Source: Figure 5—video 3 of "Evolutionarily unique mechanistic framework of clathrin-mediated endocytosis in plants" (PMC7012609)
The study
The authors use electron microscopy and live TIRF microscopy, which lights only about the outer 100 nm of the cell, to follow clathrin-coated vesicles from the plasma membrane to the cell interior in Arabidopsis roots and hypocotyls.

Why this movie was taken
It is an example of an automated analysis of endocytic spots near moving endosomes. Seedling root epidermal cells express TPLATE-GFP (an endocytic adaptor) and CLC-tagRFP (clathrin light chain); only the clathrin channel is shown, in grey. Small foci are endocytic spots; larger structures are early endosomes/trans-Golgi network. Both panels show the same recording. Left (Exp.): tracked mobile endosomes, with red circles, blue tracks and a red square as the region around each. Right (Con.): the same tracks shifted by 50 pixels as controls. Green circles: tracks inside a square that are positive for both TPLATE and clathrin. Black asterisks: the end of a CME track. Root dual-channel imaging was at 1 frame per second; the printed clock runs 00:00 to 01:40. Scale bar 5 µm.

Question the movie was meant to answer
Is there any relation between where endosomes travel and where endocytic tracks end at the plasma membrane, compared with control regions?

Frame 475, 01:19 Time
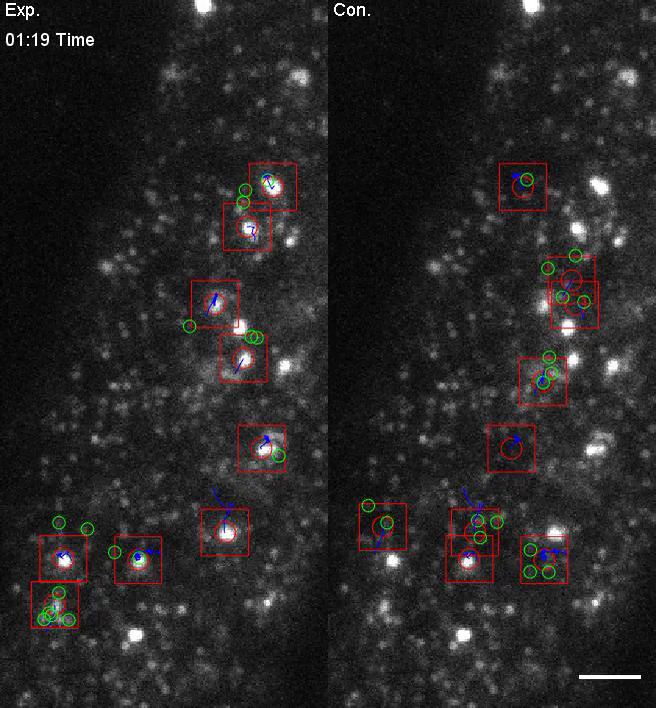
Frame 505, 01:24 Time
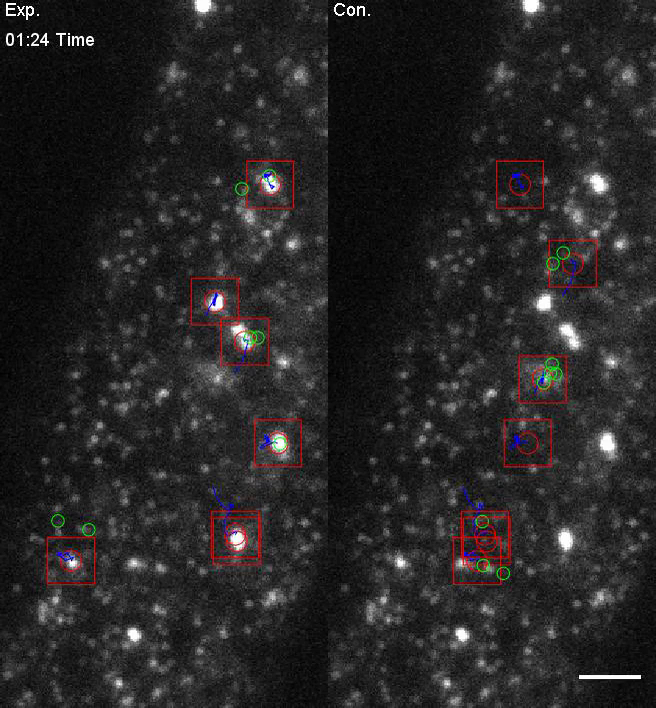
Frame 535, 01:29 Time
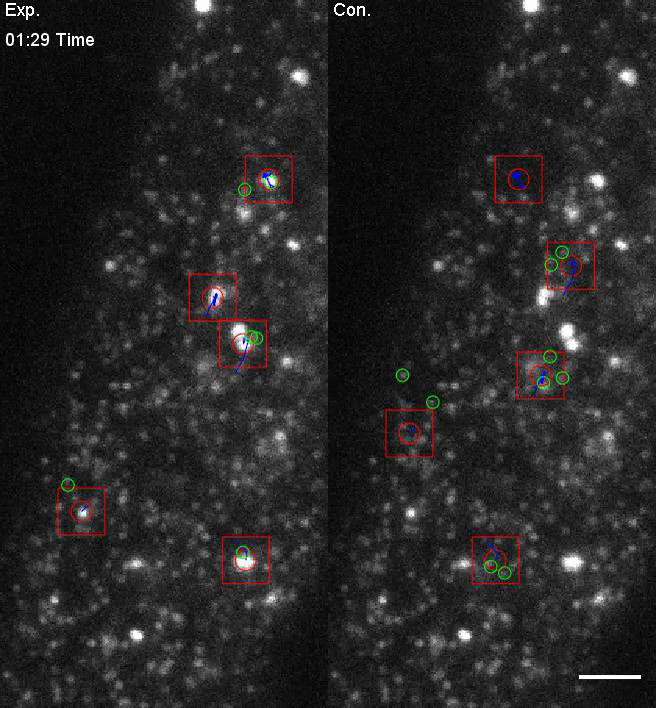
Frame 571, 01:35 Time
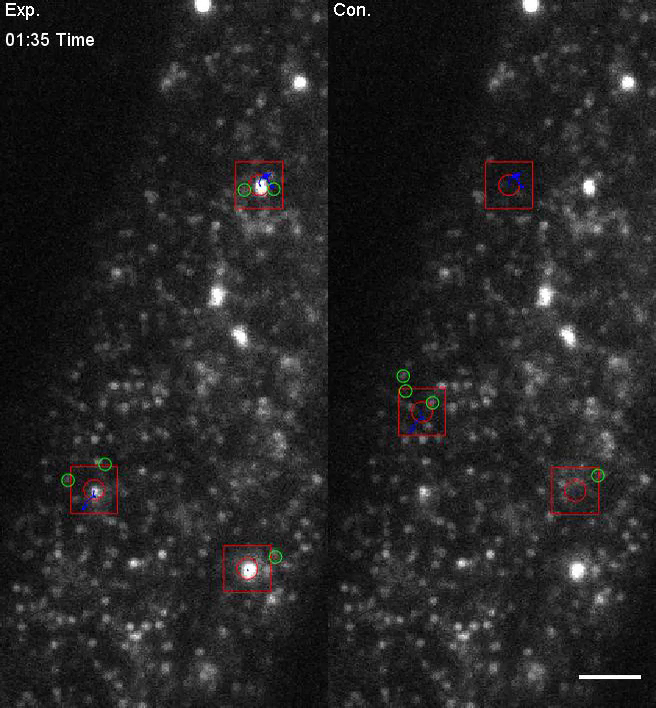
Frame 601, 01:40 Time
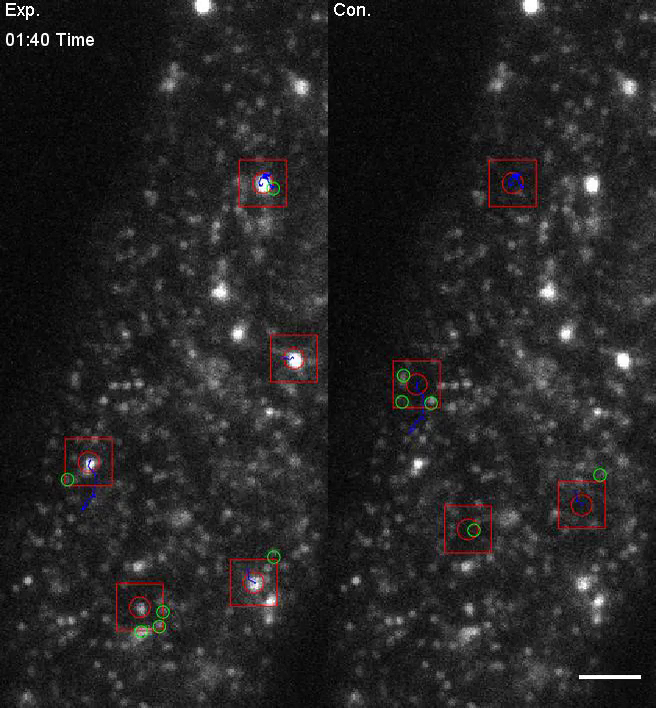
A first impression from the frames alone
A TPLATE- and clathrin-positive mark drifts the same way as the endosome it sits on. In five successive sampled frames the mark over this endosome shifts steadily in one direction, by roughly 1 µm, while the endosome moves roughly 2 µm the same way. The site beside it keeps its place from 01:34 to 01:40, which argues against drift of the whole sample. Endocytic sites elsewhere in the movie are almost fixed, so a moving double-positive object is unusual. It could be a released vesicle that still carries coat and adaptor and is tethered to the endosome. This would be the kind of transfer event that a count of track endings cannot detect, because the track moves instead of ending. Alternatives are a tracker pulled along by the endosome's own clathrin, or several short tracks linked together. The displacement is seen; the identity is inference.

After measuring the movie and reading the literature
Drifting endocytic mark: probable tracking artefact, unproven
One software-drawn mark drifts about 0.9 micrometres as a bright endosome slides past, but it falls behind, jitters and has no separate clathrin spot beneath it, so it is more likely a tracking error than a vesicle being carried, although the second colour needed to decide is not shown.

First, what is missing: TPLATE is not shown in this recording and track identities are not available, so neither a carried vesicle nor a tracking error can be proved for this 1 mark.

In plant cells, coated vesicles form at fixed membrane points and are later met by clathrin-rich early endosomes. The first reader saw a 'TPLATE plus clathrin' mark move with one, and suggested a still-coated vesicle in tow.

The motion is partly there. The mark lives 10 s and shifts 0.90 µm, mostly downward, while the endosome travels about 2.2 µm. The sample does not drift. But the mark does not ride: it starts on the endosome centre, stalls as the endosome leaves, jumps sideways and ends 1.37 µm away. Its steps are almost uncorrelated with the endosome's in y (0.20) and opposed in x (-0.75).

The other panel shows the same clathrin image without overlay here. In 8 of 8 off-centre images, no outlying clathrin spot lies under the mark, whereas ordinary off-endosome marks average to a centred peak. Marks on bright objects wander about twice as far as others (16 versus 51 tracks), and controls show similar-sized shifts.

Two measurements limit this reading. Marks on endosomes do not generally follow them: 1 of 13 testable, this one, shows clear agreement in direction, though its endosome moved furthest. And about half of the 16 most mobile marks are not on bright objects. So I claim no general pulling effect.

The best explanation, inferred at about 0.65, is a detection begun on the endosome's own clathrin and relinked at its trailing rim or to nearby sites. The methods passages describe separate spot and endosome tracking and require more than five frames of second-channel signal. In one hypocotyl endosome of the paper's two-channel movie, a weak TPLATE-channel excess travels with it, of unknown origin. A discrete TPLATE focus beside it that seemed to ride along proved fixed in place.

A carried coated vesicle keeps about 0.1. The paper sees no adaptor on the endosome after fusion, and its follow-up finds that TPLATE mostly leaves before clathrin; but some vesicles do keep both until the endosome.

The reader's point about counting should be changed: this track does end, inside the endosome square, at 94 s. If it was kept, it could count as a termination. Whether such tracks affect Figure 5B is untested from one example. Raw two-channel data with the authors' tracks would settle it.

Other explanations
1. Several fixed membrane sites joined by the linker. For: stall at 87-88 s, sideways jumps, dense foci. Against: no clear clathrin spots at the stops, though glare may hide them. About 0.25, inside the 0.65.

2. Released clathrin- and TPLATE-bearing vesicle tethered to the endosome (first reader). For: y level correlation 0.88; the only 1 of 13 on-endosome marks with clear directional agreement; the paper says some CCVs keep coat and adaptor until they reach the EE. Against: gap grows to 1.37 µm; x steps opposed; no discrete clathrin spot; no visible adaptor on the EE after fusion; the fixed TPLATE focus in fig6-video1 was not carried. About 0.1.

3. A real TPLATE-bearing object moving near, not attached to, the endosome (cytoplasmic or actin flow). For: significant y drift; TPLATE unseen. Against: jitter, no clathrin spot. About 0.17.

4. Overlay drawn late. A 2-3 s lag cuts mark-to-endosome rms only from 10.1 to 7.5 px. On-endosome marks do have more clathrin at earlier images (33 at 3-4 images before, 28 at zero, 19 at 4 after), which a lag would give, but so would trailing. Off-endosome marks test it weakly. About 0.08 as main cause.

5. Sample drift: excluded.

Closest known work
Nearest: PMC7012609 (source, opened). Same movie; reports CCVs collected by EE/TGN and TPLATE lost before or at arrival. Differs: reports no moving double-positive mark. Left as new: only this single unexplained mark, probably technical.

PMC8691179 (opened, passages): in 258 departure traces a significant majority show TPLATE leaving before clathrin; TPLATE is not enriched in purified CCVs. This makes a TPLATE-bearing vesicle carried for 10 s less expected. It does not follow vesicles on endosomes in the passages read.

PMC4775215 (opened, passages): yeast pan1-18TA gives stable association of endocytic vesicles with endosomes. Similar idea; different organism and a mutant.

PMC5401915 (opened, passages): the cited tracking method; it notes gap linking and drops tracks under 5 s because linking biases short tracks. No endosome-pulled tracks found in the passages.

PMC6853982 (abstract only): TPLATE-complex subunits on autophagosomes.

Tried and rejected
Sample drift. Repeated frames: 6-fold hold only. Overlay hiding the data: read from the other panel, zero offset. Overlay lag as sole cause. General co-movement of marks with endosomes: not found, 1 of 13, so I withdraw it as support for a general tracker-pull effect. In fig6-video1 the brightest TPLATE point kept a similar place relative to the endosome for 6 images (26-31), which looked like a rider; checked directly, it is a fixed focus at x 93-96, y 145-147 over images 26-32 and the endosome centre shifted around it. Radial test crashed at near-zero radius and was rerun. Searches for tracks pulled by endosomes and for TPLATE on moving TGN gave no direct match.

